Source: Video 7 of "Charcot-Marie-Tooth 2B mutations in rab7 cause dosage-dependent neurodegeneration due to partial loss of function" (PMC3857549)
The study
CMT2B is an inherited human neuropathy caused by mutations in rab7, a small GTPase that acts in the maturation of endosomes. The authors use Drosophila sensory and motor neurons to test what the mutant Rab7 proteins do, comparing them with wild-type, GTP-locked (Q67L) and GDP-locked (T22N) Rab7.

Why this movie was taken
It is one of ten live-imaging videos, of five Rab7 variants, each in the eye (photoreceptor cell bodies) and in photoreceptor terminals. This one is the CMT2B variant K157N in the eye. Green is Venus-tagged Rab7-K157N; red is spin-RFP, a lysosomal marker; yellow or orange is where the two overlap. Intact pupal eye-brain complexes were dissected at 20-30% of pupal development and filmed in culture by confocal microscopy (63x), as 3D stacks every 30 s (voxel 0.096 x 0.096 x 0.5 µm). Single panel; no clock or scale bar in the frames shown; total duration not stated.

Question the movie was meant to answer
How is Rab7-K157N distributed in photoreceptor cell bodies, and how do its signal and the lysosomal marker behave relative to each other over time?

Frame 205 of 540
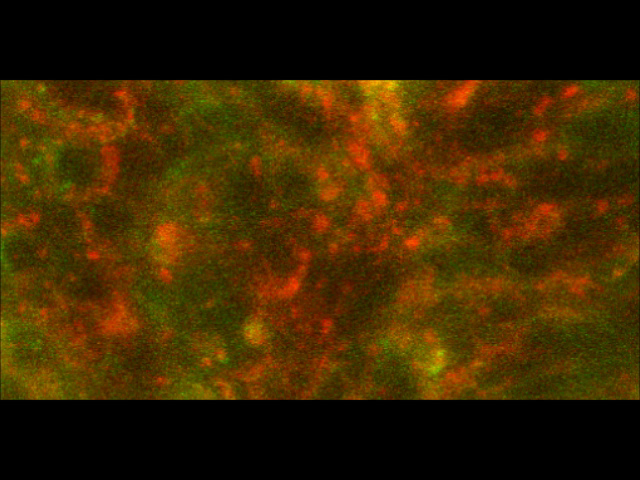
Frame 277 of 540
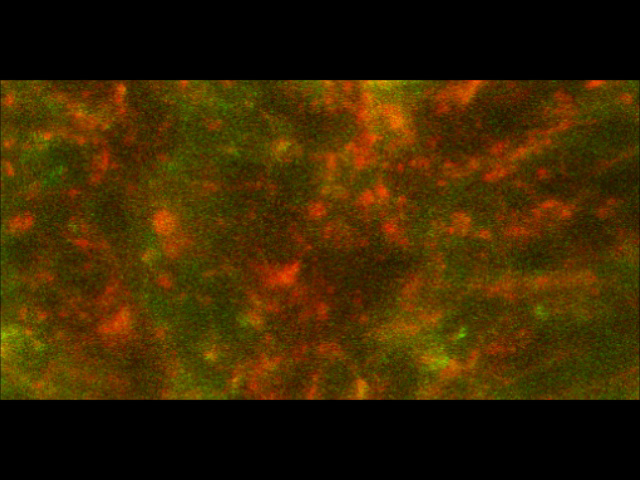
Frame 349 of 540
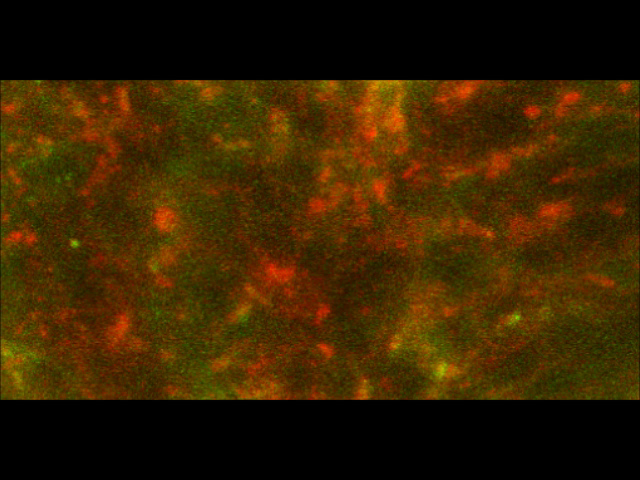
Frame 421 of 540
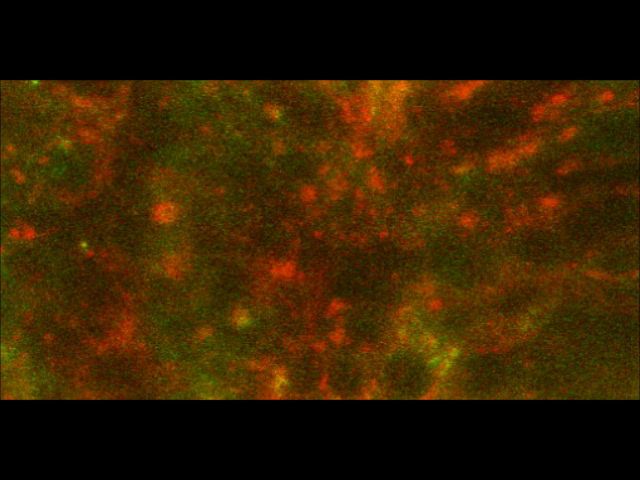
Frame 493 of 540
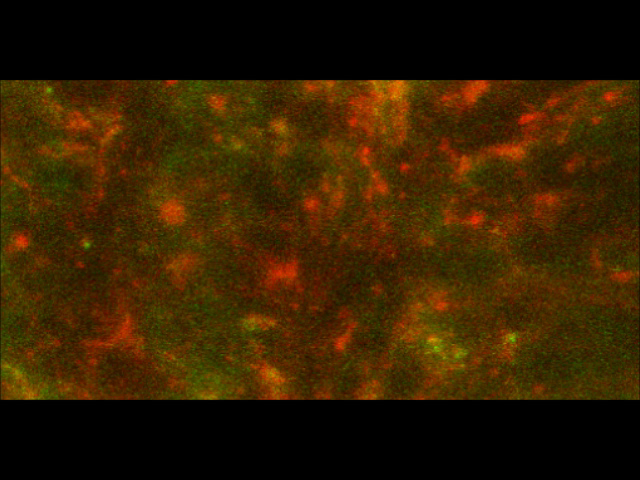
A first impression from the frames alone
A round lysosome seems to bud off a second body over tens of minutes; the second body moves away and may absorb a small punctum. Seen: the round body carries spin-RFP with some Venus and stays near one place all movie. It is single until about 138, elongates downward at 154-200, and is two-lobed at 205-261. By 322-353 there are two bodies, and the lower one is farther away by 368-421. A small spin-RFP punctum that sat below the pair until about 353 is no longer separate at 368, when the lower body reaches its position. The lower body is broad at 475-493 and persists to the end. Inference: slow budding or partition of a late endosome/lysosome, with both products keeping similar marker content, then possible clustering or fusion with the punctum. The notes do not describe this. A deeper organelle sliding out from behind the first is the main alternative. If real, membrane with modest Rab7-K157N can still divide and perhaps fuse.

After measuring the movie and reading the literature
Two touching lysosomes part; budding not shown
In one event in one movie, a round lysosome in a fly eye becomes two-lobed and the lobes drift apart over about 24 minutes, but a second faint lysosome had already moved up to it from the side, so a meeting and parting of neighbours explains it at least as well as budding.

Does a round, spin-RFP-positive lysosome in an eye expressing Rab7-K157N bud off a second body? The tests that would decide it, a membrane neck in z-stacks and transfer of labelled parent membrane, cannot be run on this file. This is one event in one movie.

The file contains 120 distinct images, each repeated four or five times; at the published 30-s interval it covers about an hour. What is seen is real: from about frame 156 red signal grows beneath the round body, and the distance between the lobes rises from 22 to 46 px by frame 372. The dip between them deepens from none at frame 206 to almost complete at frame 363, about 24 minutes in all. Both lobes have a similar Venus-to-RFP ratio.

Every-timepoint viewing adds what the first reader missed. A fainter red body approaches from the right from about frame 57, closing from 58 to 30 px by frame 138 and touching soon after. By frames 251-318 the lower and right signals make one broad patch, so the departing 'daughter' probably includes material from elsewhere. Against this, the round body looks elongated by frames 107-125, before contact, so the lower lobe needs a hidden third body or a bud.

The round body's core does not dim while the lower body appears. Its width falls from about 26 to 23.5 px, as a partition would predict, but 4 of 16 bodies in the field narrowed more, so this is weak evidence.

The absorption of the small punctum is mistimed: two maxima remain until about frame 399, one is seen at 417, and a second reappears at 471-498. Contact fits as well as fusion.

An automatic search found look-alikes in K157N (2 among 50 long tracks), WT (2/68), V162M (11/86) and T22N (2/19), none significantly above shifted positions. Played backwards, K157N gives the same count (2 v 2); V162M does not (11 v 2), so chance may not explain everything there. No look-alike was confirmed as fission, and nothing ties the pattern to K157N.

The paper does not describe it: Figure 5 counts rings and colour conversion, excludes K157N from the conversion analysis, and shows no K157N snapshots. Nearest known are lysosomes that tether and part without fusing in HeLa cells (PMC9437119) and fission of spin-labelled lysosomes in fly muscle (PMC4574298).

The two-lobed separation is seen; its cause is untested. I favour neighbouring lysosomes meeting and parting (about 70%); budding (about 18%) remains possible.

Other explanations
R1. True budding/partition of the parent (about 18%). For: the lower lobe arises at the parent's lower-right edge with no dip to f206; elongation precedes contact with the dim body; marker ratio is similar; parent width falls about 10%. Against: no loss of core brightness; a second body arrives in the same window; no dip at about 23 px is expected of two blurred bodies in contact; the narrowing is within the range of other bodies.
R2. Fusion of the dim body with the parent, then fission (about 8%). For: the dim body arrives and a brighter lower lobe grows; its green:red ratio rises from about 0.1 to 0.24-0.30. Against: the dim body stays distinguishable after contact (f152-242); the rise may be surrounding Venus haze.
R3. Tissue drift or focus change alone (about 4%). For: widths of 16 bodies vary 0.77-1.24, so focus does wander. Against: one lobe travels over 30 px relative to the other while the parent stays sharp.
R4. Absorption of the punctum: not established. Two maxima to about f399, one at f417, two again at f471-498. Summed red falls from about 64,000 to 40,000-50,000, confounded by fading and moving boundaries.

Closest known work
Nearest: PMC9437119 (opened by keyword passages). In HeLa cells lysosome-lysosome tethers form and mostly untether without fusing; untethering is driven by Rab7 GTP hydrolysis via TBC1D15/Fis1. Same: lysosomes meet, stay in contact and part. Differs: mammalian cells, super-resolution, 120-s videos against about 24 min here; the passages read gave nothing on CMT2B mutants.
PMC4574298 (opened by passages): Spin-RFP/GFP lysosomes live in Drosophila muscle; tubule extension, retraction, fusion and fission. Same marker and organism; differs: muscle tubules, not round bodies in photoreceptors.
PMC11151095 (opened by passages): endosome-lysosome kissing/fusion and lysosome reformation by tubulation and scission in NRK cells. Differs: goes via tubules, not a lobe.
Left as new: only one example, with cause unknown, of a slow parting in the fly eye.
Not opened, opening seen in search only: PMC8610251.

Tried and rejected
Three-component fits (disc + Gaussians) are degenerate before about f143 and after about f250, so they are not used for signal conservation. Integrated-signal conservation was abandoned: the whole-field reference fades nearly 40%, the parent core more slowly, so 'conserved sum' depends on the correction. Venus-ratio test of common origin: uninformative because of the green haze. Random fits: the dim body is not unusually bright. V162M example montages were too ambiguous to claim. Parent narrowing as evidence of partition: weakened, fifth of 16 bodies. Time-reversal test: symmetric in K157N, asymmetric in V162M (11 v 2), which goes against a universal chance account. The shifted-position null ignores tissue structure. Videos 1, 2, 4, 6, 8 and 10 were not opened.

